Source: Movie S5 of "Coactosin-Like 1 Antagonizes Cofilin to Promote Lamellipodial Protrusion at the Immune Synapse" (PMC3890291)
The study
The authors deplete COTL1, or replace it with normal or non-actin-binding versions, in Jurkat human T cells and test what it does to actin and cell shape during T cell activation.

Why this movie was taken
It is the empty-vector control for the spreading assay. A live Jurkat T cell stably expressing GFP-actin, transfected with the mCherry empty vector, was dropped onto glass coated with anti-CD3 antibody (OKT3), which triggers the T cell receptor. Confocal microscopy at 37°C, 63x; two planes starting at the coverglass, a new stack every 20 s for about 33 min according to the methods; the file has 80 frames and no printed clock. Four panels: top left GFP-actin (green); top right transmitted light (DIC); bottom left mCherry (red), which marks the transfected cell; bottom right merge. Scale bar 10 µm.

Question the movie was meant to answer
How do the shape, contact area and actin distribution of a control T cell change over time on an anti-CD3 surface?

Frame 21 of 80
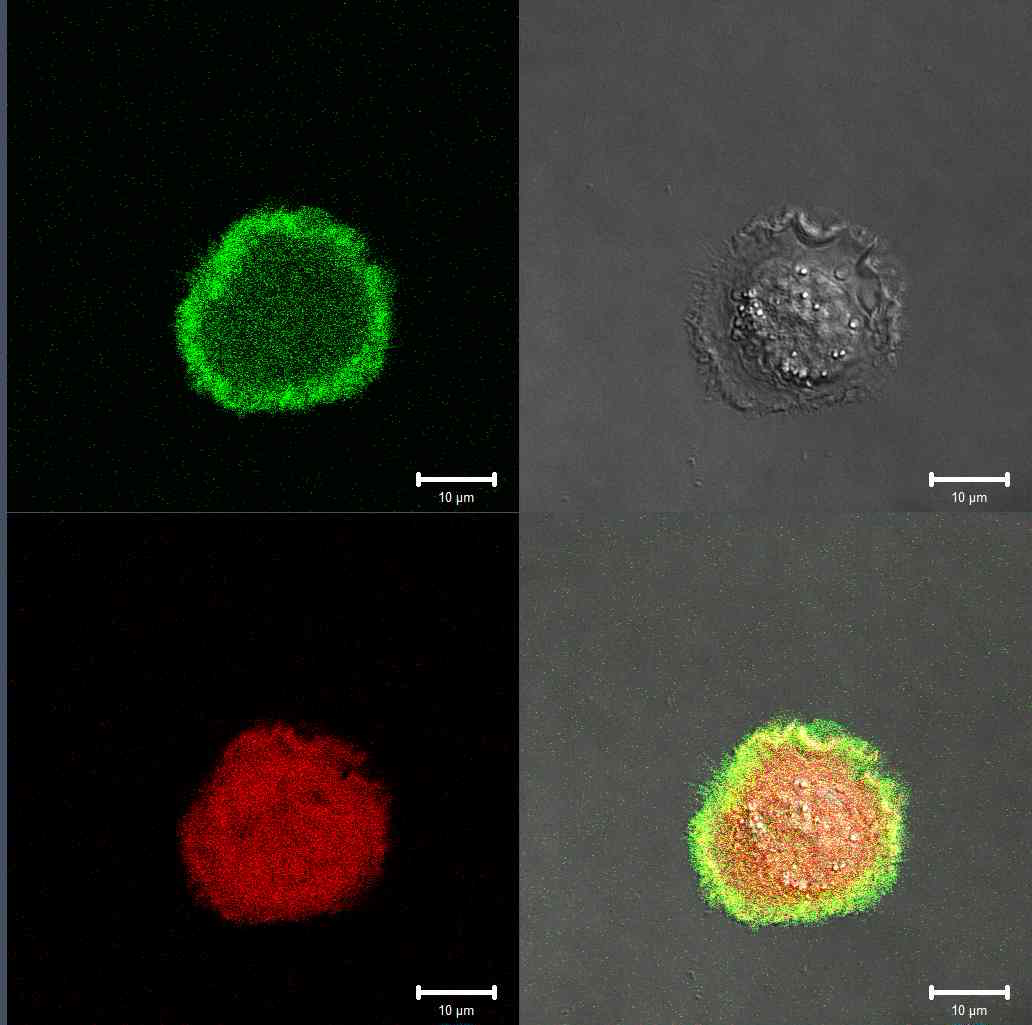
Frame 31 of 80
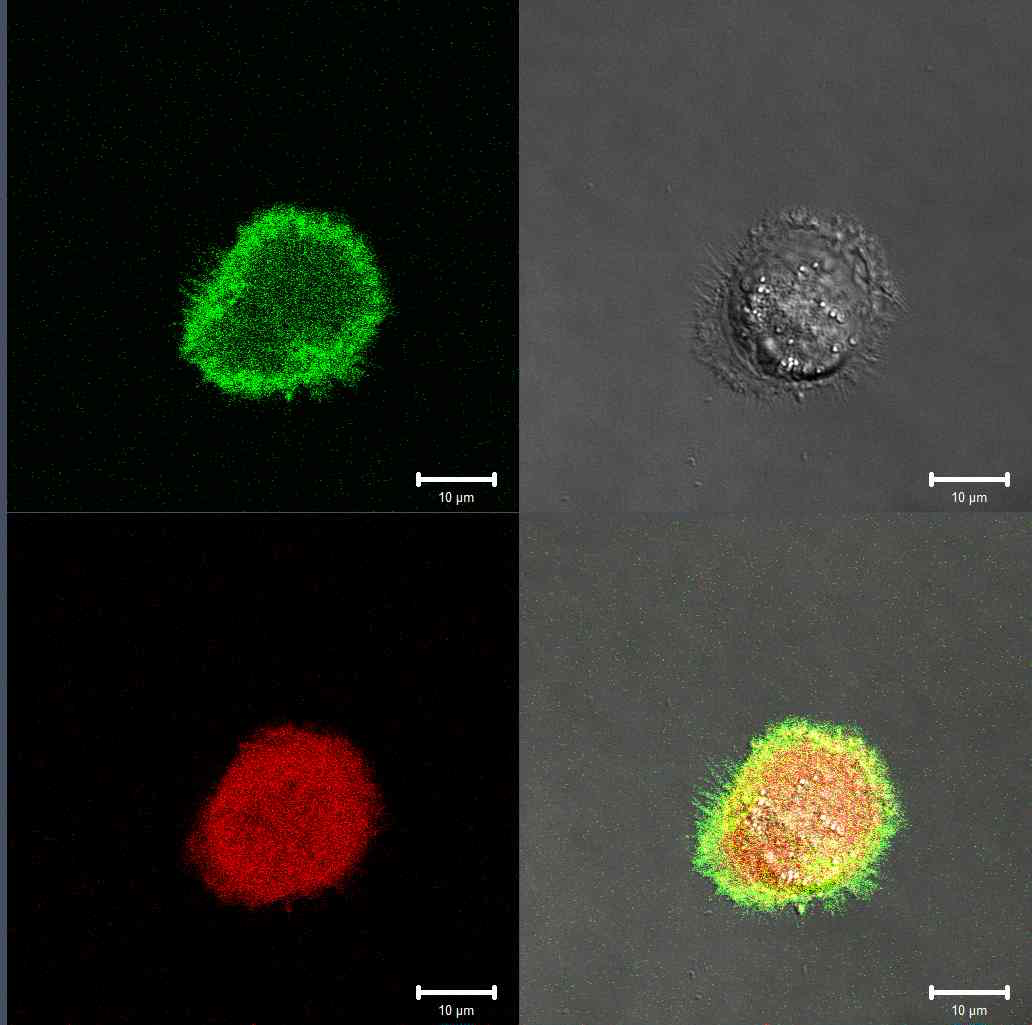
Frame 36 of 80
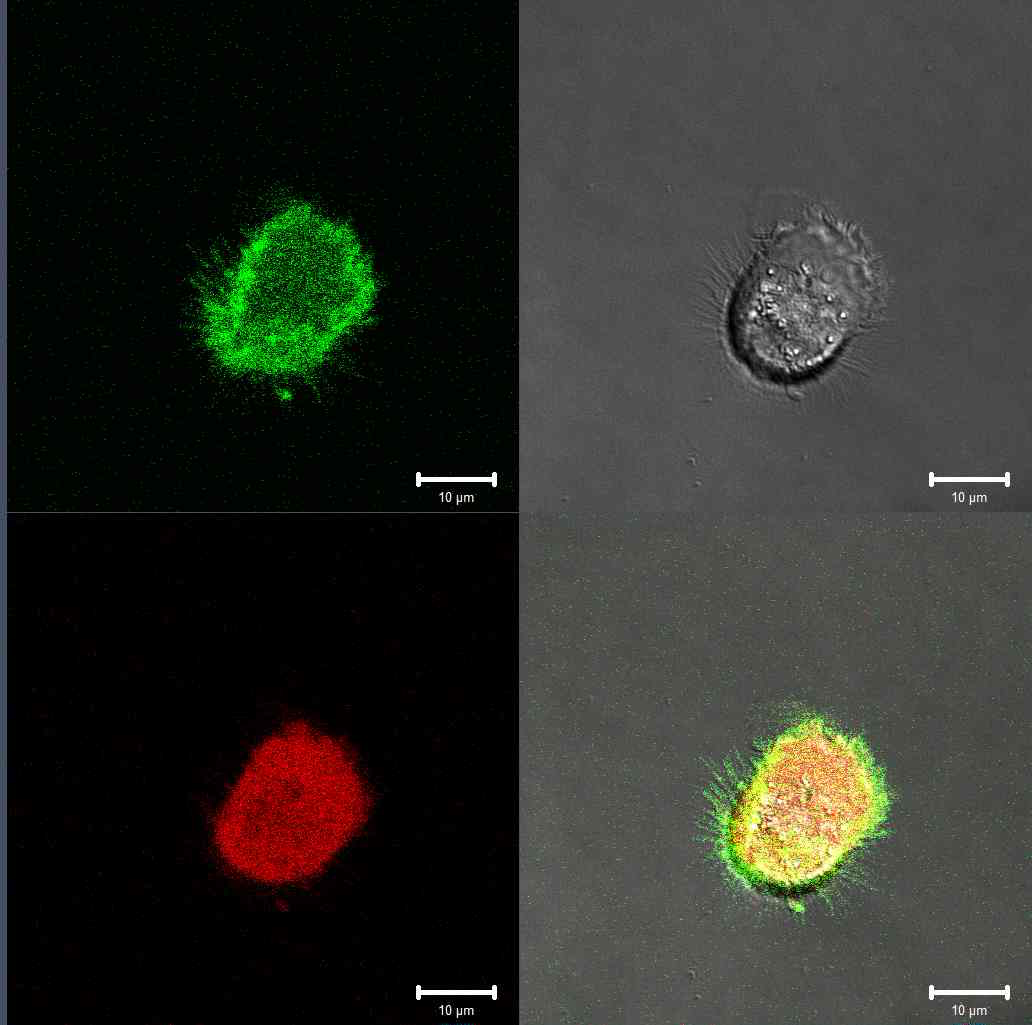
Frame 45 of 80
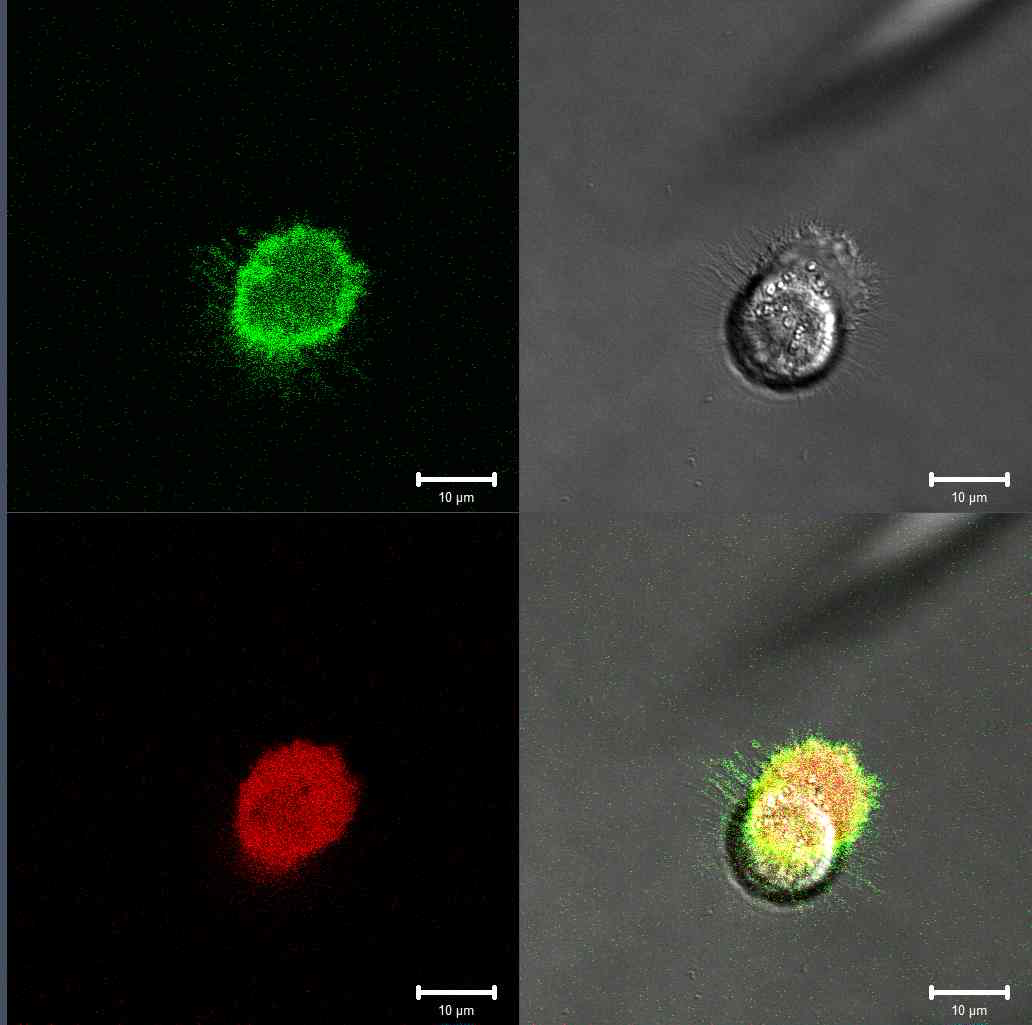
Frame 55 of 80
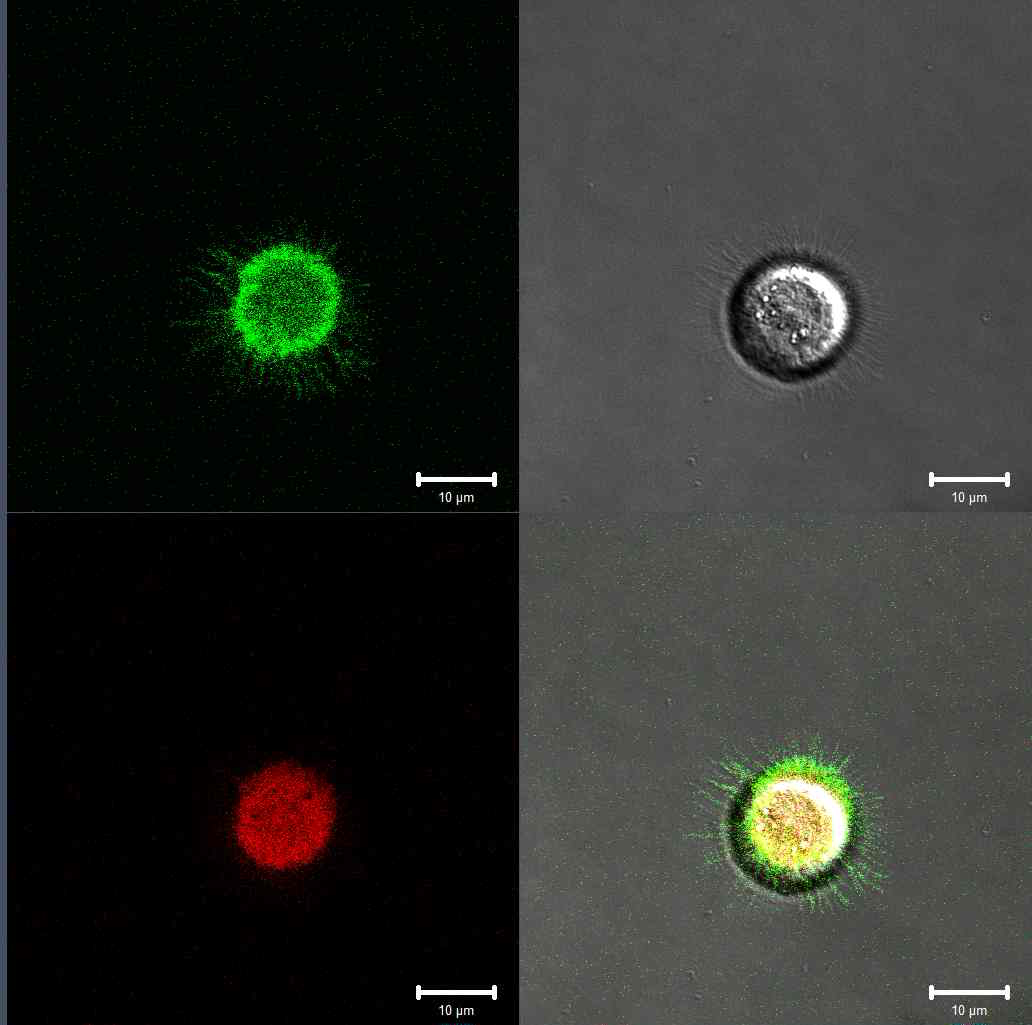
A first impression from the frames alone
Control T cell spreads fully, then gives back over four fifths of its contact while still on the stimulating antibody. Frames: the contact reaches about 28-29 µm by 3 min, holds to about 7 min, then peels flank by flank to about 12 µm, while the body returns to a steep 15 µm sphere. Spreading takes about 2 min and withdrawal more than 10 min, with one fast episode at frames 31-36. The bound ligand should still be present, so the background predicts spreading but does not explain reversal. Inference: fading receptor signalling, myosin tension overcoming adhesion with no integrin ligand supplied, or light damage. The cell resumes blebbing and protruding at the end, so it has not simply died.

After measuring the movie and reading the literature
Control T cell spreads, then pulls back
One normal T cell flattens onto an activating surface within about three minutes and then gives up about three quarters of its contact over the next 23 minutes; the source paper already states this retraction and pictures it.

What caused the withdrawal cannot be tested here: no inhibitor, integrin ligand, signalling reporter or unilluminated cell is shown. The withdrawal itself is real, in one of one control cell.

Contact grows from 123 to 617 µm² by frame 10 (3 min at the stated 20 s), is at 94% of peak at frame 21, and ends near 154 µm². The mCherry outline, which omits the thin spikes, goes from 554 to 128 µm². Across six threshold and channel choices the loss is 66-79%: about three quarters, not 'over four fifths'. Spreading ran at 246 µm²/min; withdrawal peaked at 67 over frames 31-36.

It is not an imaging effect. Core mCherry brightness stays at 128-144 from frame 10 on and transmitted light shows the flat cell becoming a sphere. Withdrawal is directional: north-west, west and southern flanks reach half by frames 32-35, north-east at frame 50. Against a simple collapse, the north-east edge was still advancing until frame 31, and a faint new northern protrusion of up to 13.8 µm² appeared at frames 33-35. The spikes around the rounded cell end about 1 µm inside the former edge and keep their angles for minutes, as retraction fibres should.

Both COTL1-rescued cells in Movie S7 also shrink, but the pair still holds about 65% of peak area when the control holds 25%. COTL1-depleted and mutant cells barely spread, so they do not test reversal.

The paper already reports it. The text gives 'retraction after about 5 min' and cites this movie, and the Vector row of Figure 4A appears to be this cell, retracting to 900 s. One mismatch: the ten-cell mean in Figure 4B rises until about 400 s and is nearly flat to 600 s, where it stops. It supports neither a 2-minute maximum nor a clear retraction, so how deeply control cells usually retract is not documented.

The nearest outside paper, PMC3284572, saw GFP-actin Jurkat cells contract within 5 minutes of full spreading on fluid anti-CD3 membranes, but less on poorly mobile ligand. PMC4956410 describes cells on anti-CD3 glass reaching a constant size. Both leave this cell at the strong end.

My best account, about 55%, is contraction and inward actin flow outlasting protrusion where no integrin ligand was added; VCAM-1 is known to slow that flow severalfold. Light damage (20%) and fading signal (18%) remain open. The first reader saw the event correctly and listed sensible causes, but none is tested, and the reversal is expected by the authors themselves. Interest is low.

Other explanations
1. Light damage or imaging stress, about 20% as main cause, possible contributor. For: two-colour confocal every 20 s; plain RPMI; dimmer GFP ring at the end; late protrusions. Against: mCherry is retained (core 128-144), withdrawal is orderly, and S7 under the nominally same sampling retracts less. Unilluminated cells are absent, so not excluded.
2. Fading receptor signalling as the primary trigger, about 18%. For: TCR signalling is known to be transient. Against: nothing measured; overlaps with the main account.
3. OKT3 peeling from the glass, or receptor stripping or internalisation, about 6%. For: fits flank-wise peeling. Against: fibres stay anchored near the old edge, so some attachments survive.
4. Focus drift, bleaching or display scaling, about 1%. Against: stable mCherry core, DIC rounding in parallel, loss in both channels at all thresholds.

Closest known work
PMC3890291 (source, opened): states and pictures the same retraction; lacks its full-length quantification and a cause.
PMC3284572 (opened in part; nearest outside paper): GFP-actin Jurkat cells on stimulatory bilayers contract within 5 min of maximal spreading on fluid membranes, much less on low-mobility ones. Same sequence, line and reporter; differs in surface, and immobile ligand contracts less there. What is left over is only the depth and one-sidedness of withdrawal on adsorbed antibody in one cell.
PMC10715734 (opened in part): most B cells contract after maximal spreading, through Arp2/3, N-WASP and myosin. Different cell and receptor.
PMC4956410 (opened in part): Jurkat on anti-CD3 glass reach a constant size in 3-7 min; no rounding up in the passages read.
PMC5778112 (opened in part): VCAM-1 slows Jurkat actin flow on OKT3 from 85-95 to about 15 nm/s, while ICAM-1 does not; imaged 4 min.
PMC7049817 (opened in part): synapse breaking after WASP loss and tension decay; myosin inhibition favours breaking, the opposite sign to contraction-driven withdrawal.
PMC8343233 (opened in part): background only.
Not readable here: PMC4325839, PMC3373411, PMC3290643, PMC1779663.

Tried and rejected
Bleaching, focus and threshold choice as causes of the loss: tested in both channels, rejected. New filopodia as the main source of spikes: rejected for stationary angles inside the old footprint; a first attempt failed on a panel-size mismatch. A real but brief new northern protrusion was found, so 'pure withdrawal' was rejected for frames 33-35. Per-cell split of S7: early frames failed, only frame 31 onward used. S6 and S8 as tests of reversal: rejected, they barely spread. Searches at checks gave no closer match than a check.

